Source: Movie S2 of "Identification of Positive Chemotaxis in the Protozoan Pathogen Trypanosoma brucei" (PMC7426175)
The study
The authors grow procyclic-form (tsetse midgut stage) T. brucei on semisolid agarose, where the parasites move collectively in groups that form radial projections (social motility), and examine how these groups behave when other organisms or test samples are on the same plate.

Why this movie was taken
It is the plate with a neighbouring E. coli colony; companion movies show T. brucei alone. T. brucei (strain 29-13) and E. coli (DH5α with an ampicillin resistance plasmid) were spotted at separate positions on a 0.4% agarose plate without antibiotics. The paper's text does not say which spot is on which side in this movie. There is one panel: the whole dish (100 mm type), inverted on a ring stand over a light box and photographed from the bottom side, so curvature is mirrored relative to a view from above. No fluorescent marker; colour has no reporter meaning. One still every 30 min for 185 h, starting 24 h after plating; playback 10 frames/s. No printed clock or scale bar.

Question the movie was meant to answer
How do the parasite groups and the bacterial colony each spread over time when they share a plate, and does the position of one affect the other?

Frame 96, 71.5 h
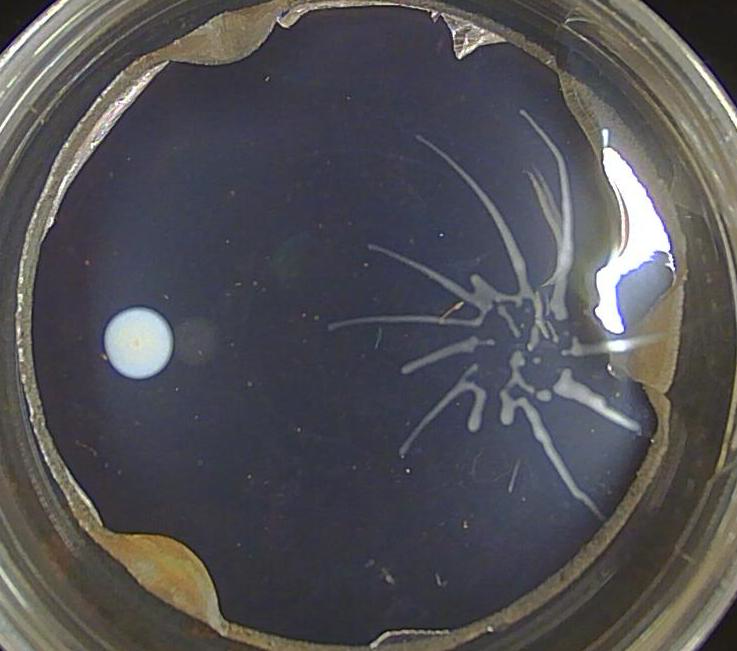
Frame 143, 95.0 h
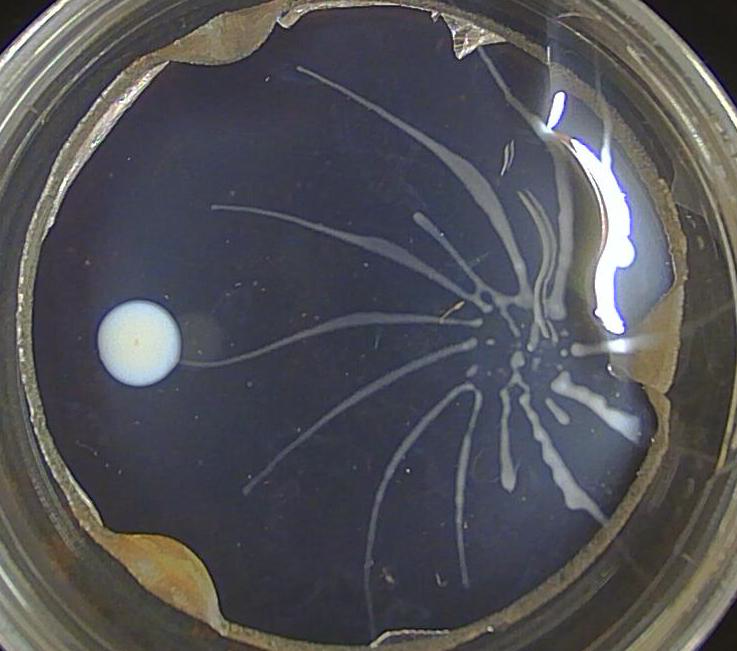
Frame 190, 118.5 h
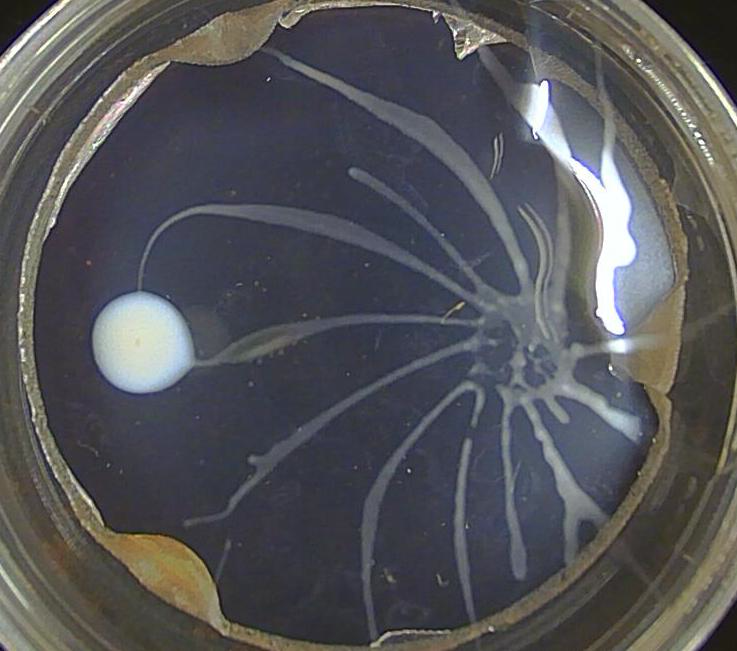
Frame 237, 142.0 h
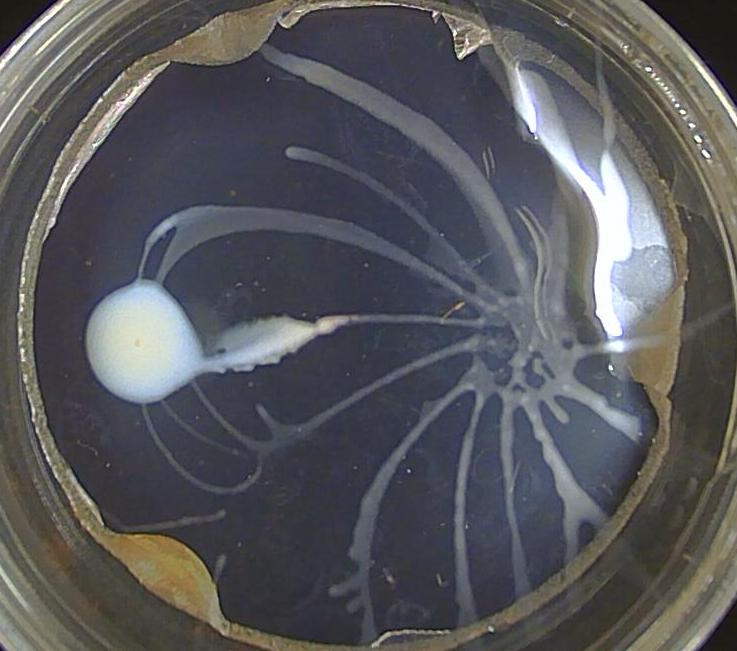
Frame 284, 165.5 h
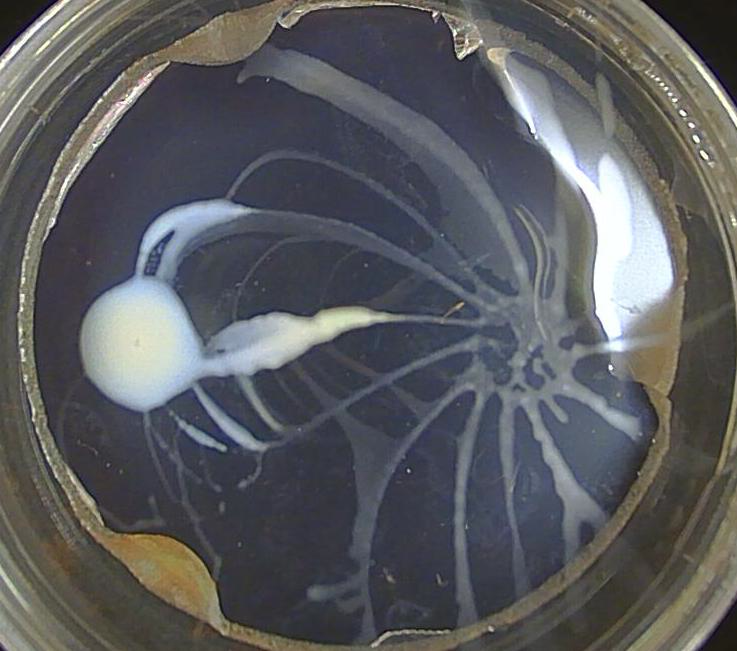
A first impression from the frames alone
Dense whitening starts inside a parasite arm ahead of the colony, as if bacteria were carried there. Seen: after contact, an isolated dense patch forms in the swollen stretch by about 115-118.5 h while the neck toward the colony is still translucent. Density then grows both back to the colony and on toward the parasite inoculum. Inference: a contiguous growth front would whiten the neck first, so a few bacteria may have been moved ahead by parasite swimming, film flow or their own swimming, then multiplied. Crowded or dying parasites could also scatter light.

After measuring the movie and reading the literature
Bacteria-like whitening starts inside parasite arms, beyond the colony
About a day after an arm of swimming parasites touched a bacterial colony, dense white growth appeared first about a centimetre up the arm and filled the neck beside the colony hours later, which suggests, but does not prove, that a few bacteria had spread unseen along the arm.

On this plate an arm of swimming trypanosomes bends toward an E. coli colony and touches it at about 89 h. For a day nothing white appears; the arm widens about a centimetre back from the colony and grows dimmer. At 116-117 h the widened stretch turns yellowish, then white. Whitening begins 9-13 mm along the arm and runs both ways; the neck beside the colony lags by 9-10 h. Drift and lighting cannot explain this. The first reader's observation stands.

It is not a rule. Of six whitening arms or branches measured on two E. coli plates, three are clearly detached, all on S2 (first arm, second arm, and a nearly loose fragment). The lower arm of S4 shows a modest 5.5 h neck lag. S2 rib 1 and the upper arm of S4 whiten almost together. An earlier S4 measurement was off the arm and has been withdrawn.

The material is most likely bacteria, though nothing is labelled. Settled arm pixels in the contact region often brighten strongly within 10 h (3.2% on S2); in a non-contact region of the same plate none of 59,525 did, and on parasite-only plates 0.04% and 0.29% did. One S4 control box failed. Brightness on S2 doubles in roughly 1.5-3 h, though up to 4.5 h for the second arm without gamma correction, generally too fast for trypanosome division. The free colony edge moved only 12 px in 50 h, so colony-edge growth cannot reach the patch in time. The economical reading is that sparse bacteria spread along the wet arm unseen and first became dense where it was wide.

What moved them is untested. The needed speed is close to the later visible advance, so no jump is required; film flow, bacterial swimming and parasite stirring all fit. A dilute continuous front through the neck is not excluded. S5 and S6 show parasites mixing into the colony edge but end too early.

The source paper already states that bacteria advance along projections and marks it in Fig. 1C. The parts I looked at, including Figs. 2-5, do not report where whitening starts. E. coli hitchhiking on other motile bacteria is known. What is left as new is a timing detail: in some arms dense growth appears away from the colony first. That is seen; bacterial identity is inferred; carriage by parasites is untested.

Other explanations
The probabilities are my judgement; 1 and 2 divide the best explanation.
1. Film flow or E. coli's own swimming, no parasite carriage (about 45%). For: modest speed; a bluish film spreads on S4 late. Against: DH5alpha is recA-deficient (established knowledge) and RecA is reported to promote E. coli swarming (abstract only). Untested.
2. Parasite swimming carries or stirs bacteria back (about 30%). For: parasites enter the colony edge on contact. Against: no bacterium is seen leaving with a parasite.
3. One continuous dilute front that shows first where the film is wide or thick (about 18% as the whole story). For: the patch lies in the swelling; S4 upper arm and S2 rib 1 whiten nearly together. Against: the first arm's neck whitens at a similar rate but 9-10 h late; a nearly loose fragment whitens by itself. It overlaps with 1 and 2.
4. Crowded or dying parasites scattering light (about 4%). For: a few settled pixels on S1 and S3 also brighten by >50 (0.04%, 0.29%). Against: far rarer than at contact, no colony-like white mass there, and the brightening is too fast for parasite growth.
5. Contamination unrelated to the colony (about 3%). Against: tied to contact on both plates. S4 has an extra spot near the rim.
6. Lighting or drift (<2%).

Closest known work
Nearest: PMC7426175 (opened, source). Same plate; already says that bacteria enter and advance along the projections. Left as new: in some arms the dense growth is first visible away from the colony, with the neck lagging by hours.
PMC6959979 (passages opened): nearly non-motile E. coli hitchhikes on crawling Acinetobacter on agar, and it cites Paenibacillus swarms carrying E. coli. Same: a motile partner spreads E. coli. Differs: bacterial carrier, mixed inoculum, outward co-expansion.
PMC8807625 (passages opened): trypanosome pH taxis; the passages only cite bacterial colonies as attractants.
PMC9476585, PMC8397704, PMC11058625: abstracts only; bacterial dispersal in liquid films or on other motile bacteria.
Two searches aimed at trypanosomes or protists with bacteria returned no report of bacteria dispersing along trypanosome arms other than the source.

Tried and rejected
S4 kymograph of a check and the S4 boxes of a check were placed off the arms and are withdrawn (including the 1.45 h S4 doubling); a check, with a traced ridge, replaces them and weakens the S4 repeat. Onset lines in a check had an indexing error; a check replaces them. Maximum brightening in a check did not discriminate (S3 99.9th percentile 93, S2 contact 81) because moving arm fronts count; a check restricts it to settled arm pixels. In a check the S4 non-contact box failed as a control (3.7%). Second-arm doubling depends on gamma (2.9 against 4.5 h), which weakens growth rate as proof of bacteria in that arm. Seed number was not estimated, since the detection limit in cells is unknown.

